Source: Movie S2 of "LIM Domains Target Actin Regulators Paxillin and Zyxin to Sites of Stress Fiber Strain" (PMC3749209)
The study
Actin stress fibres, the contractile actin bundles of the cell, sometimes undergo spontaneous, local strain events in which a short stretch thins and lengthens. The authors use live imaging to ask how two LIM-domain adaptor proteins, zyxin and paxillin, behave on stress fibres and whether they have a part in these events.

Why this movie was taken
It compares the two proteins in the same living cell. Mouse fibroblasts co-express zyxin-GFP and paxillin-mApple, on fibronectin-coated glass, and are left unperturbed. Spinning disk confocal, 60x lens, one frame every 10 s; the printed clock (min:s) runs from 00:00 to 08:20. The movie goes with a kymograph of a selected stretch of stress fibre. Two greyscale strips are stacked, labelled Zyxin (top) and Paxillin (bottom); they appear to be the same region in the two channels. Brighter means more of the tagged protein. Actin is not shown. No scale bar.

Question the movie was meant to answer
Does the distribution of zyxin and of paxillin along this stretch change over time, and how do the two compare in place and timing?

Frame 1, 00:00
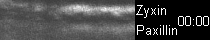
A stress fibre is a bundle of actin filaments crosslinked largely by alpha-actinin and pulled on by non-muscle myosin II. Usually anchored to fibronectin through integrin adhesions, it holds tension along its length, so a weak segment can yield and stretch while its neighbours shorten. Zyxin and paxillin are both LIM-domain adaptors of focal adhesions. In other work zyxin also sits along stress fibres and gathers at strained sites, where it brings in alpha-actinin and the actin regulator VASP to reinforce the bundle; paxillin is better known from adhesions. Following both in one unperturbed cell asks whether paxillin also joins the fibre, and whether it does so where and when zyxin does.

At the start, zyxin is already unevenly distributed: it is concentrated along roughly half of the stretch, in a long, patchy band, with only weak patches along the rest. Paxillin shows a much fainter band beside the same zyxin-rich half and little elsewhere, so the two already overlap in place. Their brightnesses cannot be compared as amounts, because the tags and expression levels differ. The shared band could be a strain site already under way or an elongated adhesion at a fibre end; without actin, one frame cannot decide, but its persistence or decay should help.

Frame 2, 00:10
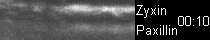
The stretch holds steady over these 10 s: zyxin stays concentrated along the same half, with the same patches inside the band, and paxillin keeps its faint band at the matching position. Neither protein visibly gains or loses ground, and the small differences in brightness are within the noise. The overlap is therefore reproducible from one frame to the next, which makes it unlikely that the weak paxillin band is just noise.

A steady pattern need not mean fixed molecules. In adhesions of other cell types, part of each protein exchanges within about a minute while another part stays bound for over half an hour, and that lasting pool is larger for paxillin, about 40% (PMC6639384). The bands may therefore reflect balanced binding and release at sites that are themselves stable, as well as some long-bound protein. Ten seconds is too short to tell a lasting adhesion from a strain site, where zyxin usually builds up and fades over minutes.

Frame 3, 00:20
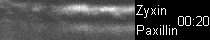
The stretch is still in its steady state: zyxin holds its two main patches within the rich half, paxillin keeps its faint band alongside, and the weakly labelled half recruits neither protein visibly. The zyxin patches look slightly better separated than 10 s ago, but that difference is no larger than the flicker between frames, so it is not evidence of loss or redistribution.

Paxillin is somewhat stronger beside the larger zyxin patch, which suggests that the two share local sites within the band, though the paxillin signal is too close to background to match them patch by patch. The patches have also kept their spacing, so this part of the fibre shows no obvious stretching or shortening over 20 s. That fits either a stable adhesion or a strain site whose lengthening is already over or very slow.

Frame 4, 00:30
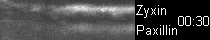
The stretch remains in its steady state: zyxin stays concentrated along the same half and paxillin keeps its faint band beside it, while the weakly labelled half gains neither protein. The second zyxin patch now blends more into the band around it, reversing the slight separation seen 10 s ago, which supports reading that difference as flicker, not redistribution.

Paxillin is again strongest beside the larger zyxin patch, so this local match has now recurred, although the signal is still too weak to compare their fine distributions. Over 30 s, neither protein shows the progressive rise expected if a strain site were actively recruiting it, nor a clear decay. Binding and release are probably close to balance along this half, but a slow change over minutes would not yet stand out, so both an adhesion and a late strain site remain possible.

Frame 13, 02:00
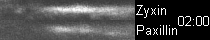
The steady state has ended: both proteins are now accumulating, most strongly at the end of the band facing the weakly labelled half. Zyxin has spread in that direction, and its main patch has lengthened and strengthened there. Paxillin shows the clearer change, rising from a faint haze at 01:30 to distinct patches by 02:00. The strongest lies within the newly enriched zyxin, a second lies beside the original main zyxin patch, and a third has appeared on a fainter side strand, farther from the weak half. The weak half itself stays dim, so this is local recruitment at several sites and not a general brightening. Some zyxin was already here, but both proteins begin their steep rise within about 10 s of each other, at 01:30–01:40, so recruitment is essentially concurrent.

The small zyxin patch in the weak half and a bulge beside the band have both moved toward the weak half by broadly similar distances, at least three times faster from about 01:20 than before. The main zyxin peak has stayed in place, so its gap to the weak-half patch has widened by about 40%. One strand is probably sliding, pulled by contraction elsewhere; the widening gap could be local stretching, or sliding past a fixed site. A burst of movement that coincides with recruitment makes a late, fading strain site less likely; an active strain site or a growing adhesion would both fit.

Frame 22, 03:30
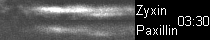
Zyxin recruitment has risen to a high plateau, but paxillin has already passed its peak. Zyxin strengthened markedly at the end facing the weak half and spread further that way, with faint signal ahead of it; it has changed little there since about 03:00, although the display clips its brightest parts. Paxillin peaked at about 02:20–02:50 and is now falling at every site: its strongest patch, still within this enriched end, has lost about a fifth of its gain, and its neighbour has faded into haze despite strong zyxin there. The shared site therefore does not mean shared timing. Paxillin probably stays bound more briefly; mApple bleaching could contribute, but paxillin in the weak half hardly changed over the same time.

The side strand still carries both proteins at matching positions, and its paxillin, brightest at about 02:30, is fading too. This patch has moved toward the weak half, as has the small zyxin patch there, while the main peaks have shifted much less. The gap between the weak-half patch and the main paxillin peak has widened, which would fit local lengthening that exposes new binding sites. However, exchanging proteins are poor position markers, and sliding past a more stable adhesion could look similar. Persistent zyxin with a transient pulse of paxillin now favours an active strain site, without proving it.

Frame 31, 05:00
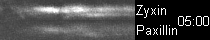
Both proteins are now leaving the shared site, paxillin further than zyxin. Paxillin's strongest patch still stands out but has lost roughly half of its signal above background since about 02:40, while zyxin still holds two strong patches. Zyxin loss is most visible between them: the bridge that joined them has weakened progressively since about 04:20, and the break looks sharpest at 05:00. Release now probably exceeds binding, as expected when strain is relieved and the bundle reinforced. mApple bleaching may exaggerate paxillin's fall, but paxillin at the far end of the band fell much less. A disassembling adhesion could also lose both proteins, but when contractility is blocked in other cells zyxin leaves adhesions before paxillin (PMC3767655), the reverse of the order here.

The first zyxin patch and the paxillin peak have crept toward the weak half, while the second zyxin patch has hardly moved, so the two zyxin patches are slightly farther apart. Loss of the bridge could itself shift the first patch's peak, so this is only weak evidence of stretching. The side-strand paxillin patch moved about as far as the main paxillin peak, so these two seem to slide together, past the nearly fixed second patch. Rise followed by decline strengthens the case for a transient strain event, but does not prove one without actin.

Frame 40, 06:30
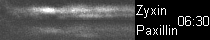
Zyxin is now leaving the second patch while the first persists, so release is site by site. By 06:00 the second patch had already dropped clearly, and by 06:30 it is slightly below its level at the start of the movie. The first is narrower but still bright at its core. This unequal loss is hard to explain by bleaching alone and suggests that binding sites last longer where the first patch sits, perhaps because some strain remains there. Zyxin between the patches has kept falling since 05:00, so the weakened bridge was no flicker; the fibre's zyxin is still continuous there, though, and nothing shows a break in the fibre.

Paxillin is weaker again but keeps a faint, distinct patch beside the first zyxin patch. The side-strand paxillin patch has faded too, while zyxin on that strand persists. Zyxin thus outlasts paxillin at shared sites, though bleaching may add to the difference.

The two zyxin patches have moved little and kept their spacing, and the main paxillin patch has slowed. The faint side-strand paxillin patch has moved toward the weak half about as far as in the previous 90 s, so the side strand probably slides on past a main bundle that has nearly stopped. Late relaxation after strain fits best, but a shrinking adhesion remains possible.

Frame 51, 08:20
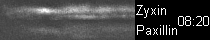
The strained-looking site is still relaxing, slowly now. Zyxin in the first patch has dimmed and its bright core has shrunk, but it remains the strongest site on the fibre, while the second patch now barely stands out from the broad band around it. Paxillin is down to a haze a little above background beside the first patch. Zyxin on the side strand persists with almost no matching paxillin. Some binding sites for zyxin therefore outlast those for paxillin, although mApple bleaching and weak signal could hide remaining paxillin.

The first zyxin patch, the paxillin haze beside it and the faint side-strand paxillin have all crept toward the weak half, so sliding continues slowly and has not stopped.

Over the whole movie, both proteins begin to build up at the same place within about 10 s of each other and then decline. Paxillin peaks first, by about 02:50, and fades first; zyxin holds a plateau to about 05:00. This fits a transient strain event in which both join the fibre but stay for different times. In other work on mechanically damaged fibres, paxillin also arrives and leaves slightly before zyxin, and its LIM-domain half is enough to bring it there (PMC3711034), so a shared LIM-based route with different release rates is possible. Without actin, thinning and lengthening are not shown, and a remodelling adhesion is not excluded.

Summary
A stress fibre carries myosin-driven tension, and a weak segment can yield. In other work, zyxin gathers at such sites and brings in alpha-actinin and VASP to reinforce the bundle. Here zyxin began concentrated along about half of the stretch, beside a faint paxillin band, and both held steady from 00:00 to at least 00:30. From about 01:20 fibre marks slid faster toward the weakly labelled half, and at 01:30–01:40 both proteins began to rise steeply at the band's end facing it; paxillin also formed patches beside the main zyxin patch and on a side strand. Paxillin peaked at about 02:20–02:50 and then declined everywhere. Zyxin rose to a plateau by about 03:00 and held it to about 05:00, then left unevenly: the bridge between its two main patches weakened from about 04:20, the second patch fell back to about its starting level by 06:30, and the first was still bright, though smaller, at 08:20. The enriched sites also crept toward the weak half, so sliding contributes to the kymograph's rise. A transient strain event followed by slow relaxation fits best, but without actin a remodelling adhesion remains possible.

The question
Yes, both distributions change. Zyxin and paxillin become enriched at the same end of the band, as the 00:20 and 02:00 frames show, and their enriched sites then shift in the same direction. They start to rise together within about 10 s, but their time courses differ: paxillin reaches half of its rise about 10–20 s before zyxin, peaks first and is nearly gone at 08:20, when zyxin's first patch persists. The same order was reported at mechanically damaged fibres (PMC3711034). A lead of one or two frames is small, and zyxin's earlier presence and clipped display blur its own start and peak. mApple bleaching may exaggerate paxillin's late loss, but it cannot produce the rise and peak. The movie does not show whether either protein responds to, or repairs, strain.

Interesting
1. Sliding speeds up at least threefold just as both proteins are recruited (from about 01:20), while the main zyxin peak stays put. The fibre may be yielding between the two, exposing new binding sites, or a strand may be sliding past an anchored adhesion. The motion and its timing are fairly certain, the cause is not. Imaging actin with alpha-actinin or photobleached marks would separate stretching from sliding.

2. Neighbouring zyxin patches have different lifetimes: the second falls to about its starting level by 06:30 while the first persists. Residual strain or different reinforcement could set release locally. I am fairly sure of the difference, less so of the cause. Photobleaching recovery at each patch, then laser severing or myosin inhibition to relax the fibre, would test whether tension retains zyxin.

3. A side strand carries both proteins from about 02:00, then keeps zyxin but almost no paxillin by 08:20, and its paxillin patch slides steadily toward the weak half. Load may be shared between strands, or this may be a separate adhesion. My confidence in the cause is low, because late paxillin is near background. Super-resolution actin imaging with an adhesion marker would distinguish these, and swapping the fluorescent tags would test for bleaching.

